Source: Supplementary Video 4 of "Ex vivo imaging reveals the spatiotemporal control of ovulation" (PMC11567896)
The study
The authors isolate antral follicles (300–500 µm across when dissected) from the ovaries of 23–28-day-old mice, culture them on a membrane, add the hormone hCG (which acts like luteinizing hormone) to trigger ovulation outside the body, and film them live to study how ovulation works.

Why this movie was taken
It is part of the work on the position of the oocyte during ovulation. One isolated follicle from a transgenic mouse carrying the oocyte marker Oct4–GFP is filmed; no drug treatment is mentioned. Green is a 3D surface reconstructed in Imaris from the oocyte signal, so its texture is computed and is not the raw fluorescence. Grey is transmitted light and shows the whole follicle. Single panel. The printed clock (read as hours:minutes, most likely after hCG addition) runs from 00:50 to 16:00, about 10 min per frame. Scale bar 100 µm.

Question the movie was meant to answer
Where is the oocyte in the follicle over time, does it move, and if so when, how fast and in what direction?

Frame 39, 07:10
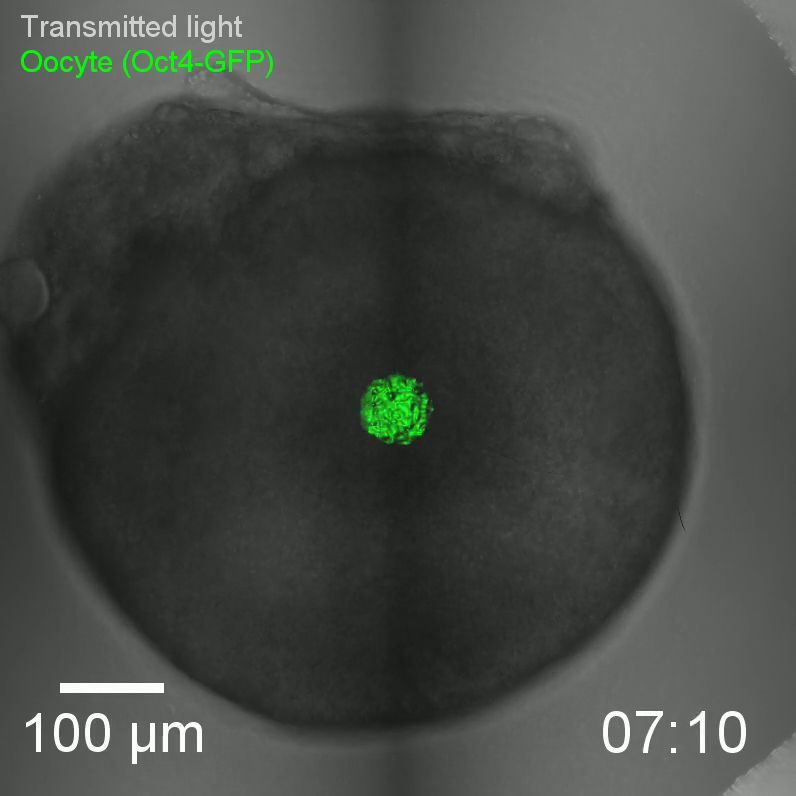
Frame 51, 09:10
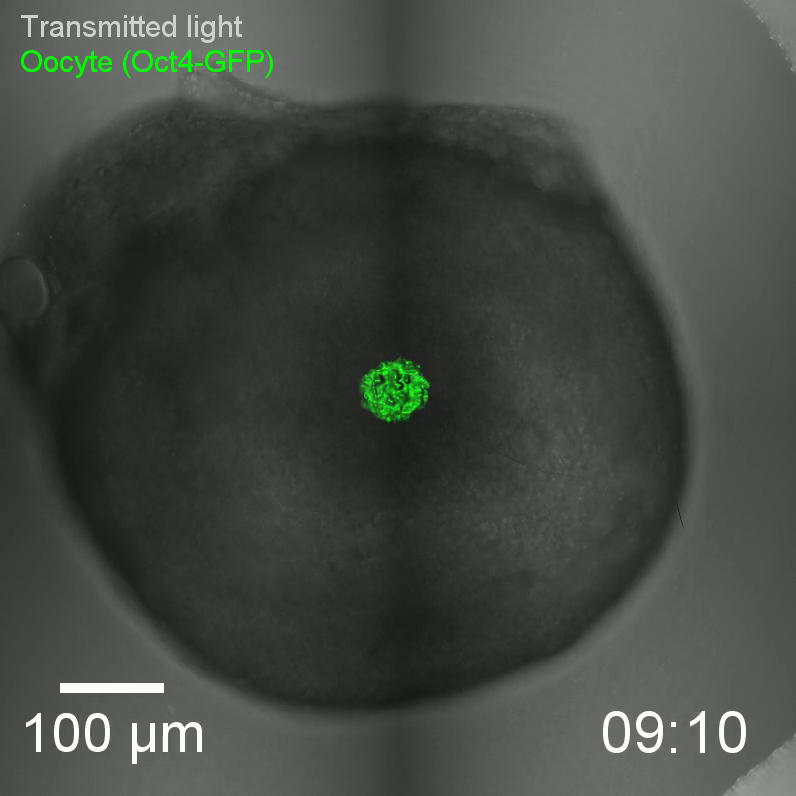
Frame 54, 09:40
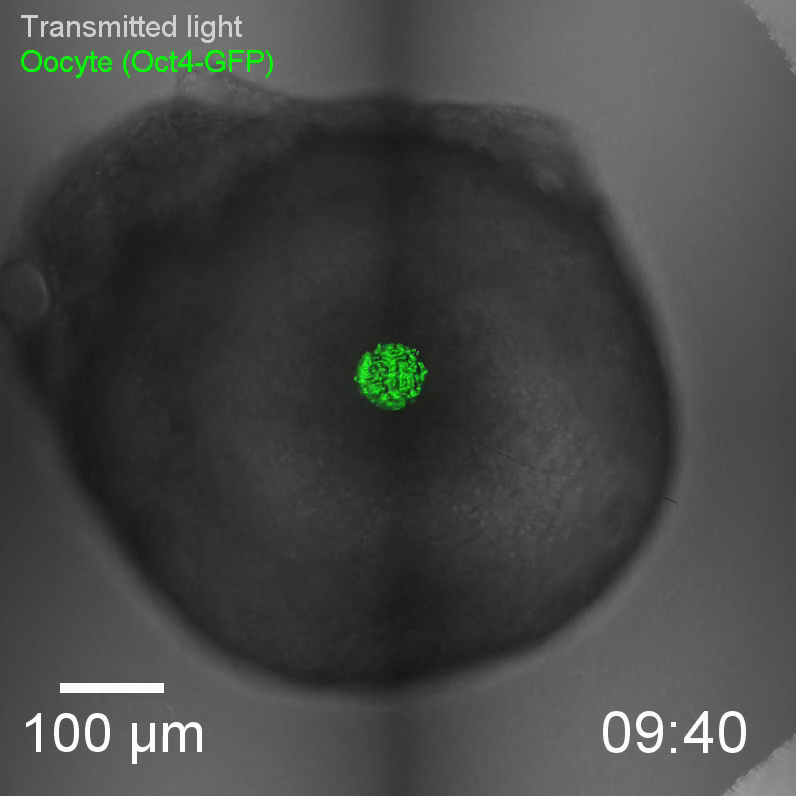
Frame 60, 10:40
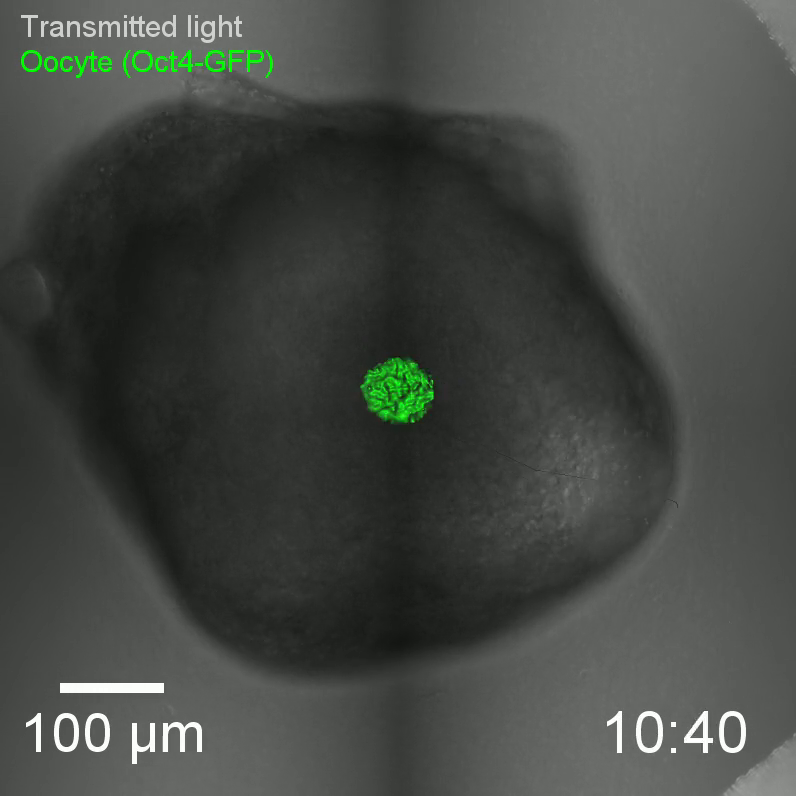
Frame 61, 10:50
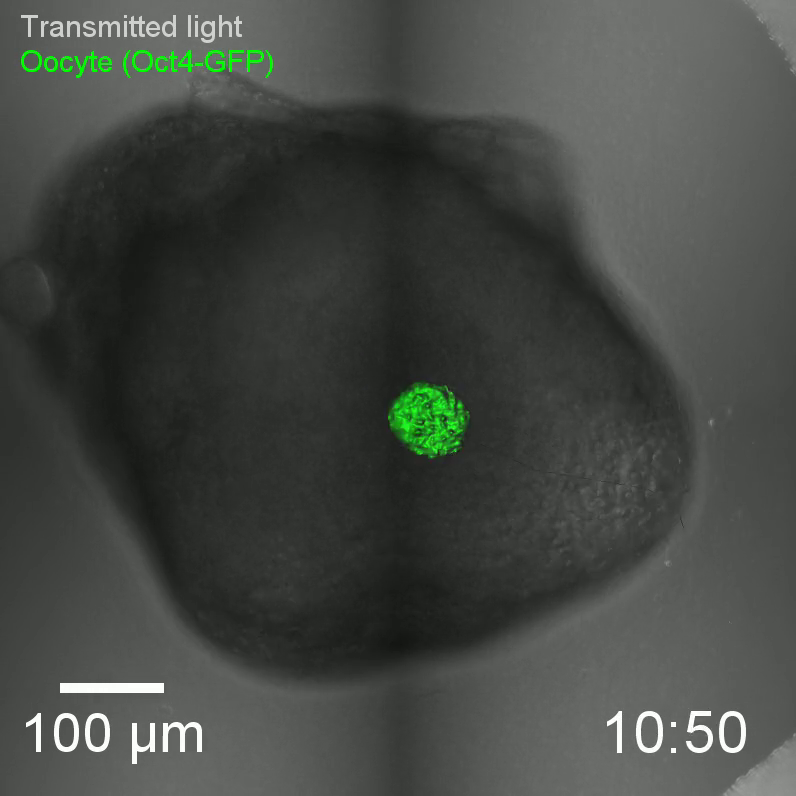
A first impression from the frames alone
The future rupture site is optically marked hours before the break, and the pale zone narrows onto it during contraction. Frames show paler, grainy, cell-textured tissue under the free wall by about 06:50-07:10. Individual cell-sized grains are resolvable by 08:10-08:30. The zone narrows and moves toward one corner by 10:40, and that corner opens between 10:50 and 11:00. Site selection therefore may not be a last-minute tear. It may start as a broad softened sector during expansion and sharpen when contraction begins. Thinning of the ovulating wall is known in general; the inference here is a broad-to-focal narrowing timed to contraction. Tethering by the attached tissue on the opposite side could bias where it forms. Tilt or changed light scattering could also contribute.

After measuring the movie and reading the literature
Pale patch marks where the follicle later bursts
In the one mouse follicle that could be measured, tissue inside the side that later burst began to look paler about four and a half hours beforehand and the pale patch spread and then tightened somewhat, but a published study already reports that follicles burst on their optically lighter side.

Can one see where a follicle will burst hours in advance? In this movie, partly yes, but n is one follicle and the marker is already published. Wall softening and site selection cannot be tested here: nothing labels the wall, and no other movie opened carries transmitted light.

I measured brightness in sectors around the follicle. Below the wall (40-110 um), the sector near 20 degrees stands out by 06:30 and is 41% brighter by 08:20 against a 22% median elsewhere. The egg leaves at 15-19 degrees. One matching angle in one follicle could arise by chance roughly three times in fourteen.

I then repeated the measurement in 25 overlapping variants. The pale peak lies within 15 degrees of the exit in 16 at 06:50 and in all 25 by 10:20. The zone widens during expansion in all 25. It narrows from 09:20 to 10:20 in 23, but by a fifth or more in only 6; by 10:40 that rises to 17. So 'broad then narrow' is right in direction, while strong narrowing belongs mostly to the last half hour, when the follicle is already distending. Near the wall it barely narrows, though its peak shifts about 20 degrees towards the final site.

Several results limit the claim. All sectors lighten during expansion. A second pale arc and a grainy lower-left patch lie elsewhere. In the first hours the palest interior was near the top, far from the rupture. The outermost wall changes selectively only during contraction. Brightfield strips of another follicle in Fig. 5 show no conspicuous pale patch.

The likeliest reading is the antrum and loosening cumulus showing through a less dense side that later thins into the stigma. Fluorescence supports this in 2 of 3 other movies. In SV1 the cell-poor interior leans to the rupture side from the start. In SV3 the rupture side is thinner by 07:04 but hardly so at 01:00, and the core's early offset points elsewhere. SV2 was not measurable. Tilt or focus could contribute and cannot be excluded.

The source paper reports a thinner theca at the future site from 0.5 h and late wall thinning, and its figure of this follicle skips the relevant hours. PMC11500180 already reports that rupture occurs on the optically lighter, antrum-expanded side, and OCT work shows asymmetric thinning. What is left is a one-follicle time course of the mark's emergence and modest tightening.

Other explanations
1. Local softening or cell loosening that selects the site and sharpens at contraction (first reader): about 15%. For: direction of narrowing is robust in this follicle (23/25 variants by 10:20, before the break) and core grain is biased early. Against: only 6/25 narrow by 20% or more by 10:20; near-wall band barely narrows; outer band not selective before contraction. Softness itself untested.
2. Tilt, focus or lensing as main cause: about 12%. For: brightness and grain depend on path length and focus; no z-stack of the transmitted channel to test it. Against: angle is stable in the 40-150 um bands while other sectors darken, and SV1/SV3 fluorescence shows the asymmetry independently.
3. Tile seam or vignette: about 3%. Against: the 10 raw same-pixel variants give similar results.
4. Tethering by attached tissue biases the site: untestable with one follicle (not exclusive of the others). Rupture is on the free half.

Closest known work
PMC11500180 (passages opened), nearest: in ex vivo mouse follicles the rupture site 'can be reliably predicted based on morphology'; rupture is in the antrum-expanded wall that is 'optically lighter in color on brightfield' (model on 92 follicles imaged before and after ovulation induction). Same: optical marker of the rupture side, antral cause. Differs: alginate-grown follicles, stills, no continuous angle or width. What is left as new: a one-follicle time course of emergence, spread and modest tightening.
PMC12744267 (passages opened): OCT at 0, 4, 8, 11 h shows antrum expansion and asymmetric wall thinning; no tracked angle or narrowing.
PMC11567896 (source, passages opened): thin theca at 0.5 h, late stigma thinning.
Martin and Talbot 1987 (hamster rupture-site thinning) seen only as a citation, not opened.

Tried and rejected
Radial-profile thickness in SV1/SV3 failed (saturation; 8-um floor values) and was not used. SV3 masks in a check leaked; replaced in a check. SV1 '100 deg thinnest' values are an artefact of blanking the attached small follicle. Seam/vignette rejected. My earlier statement that the zone does not travel was too broad: the near-wall peak shifts about 20 deg. Narrowing is not found near the wall, and is below 20% in most variants before 10:40.

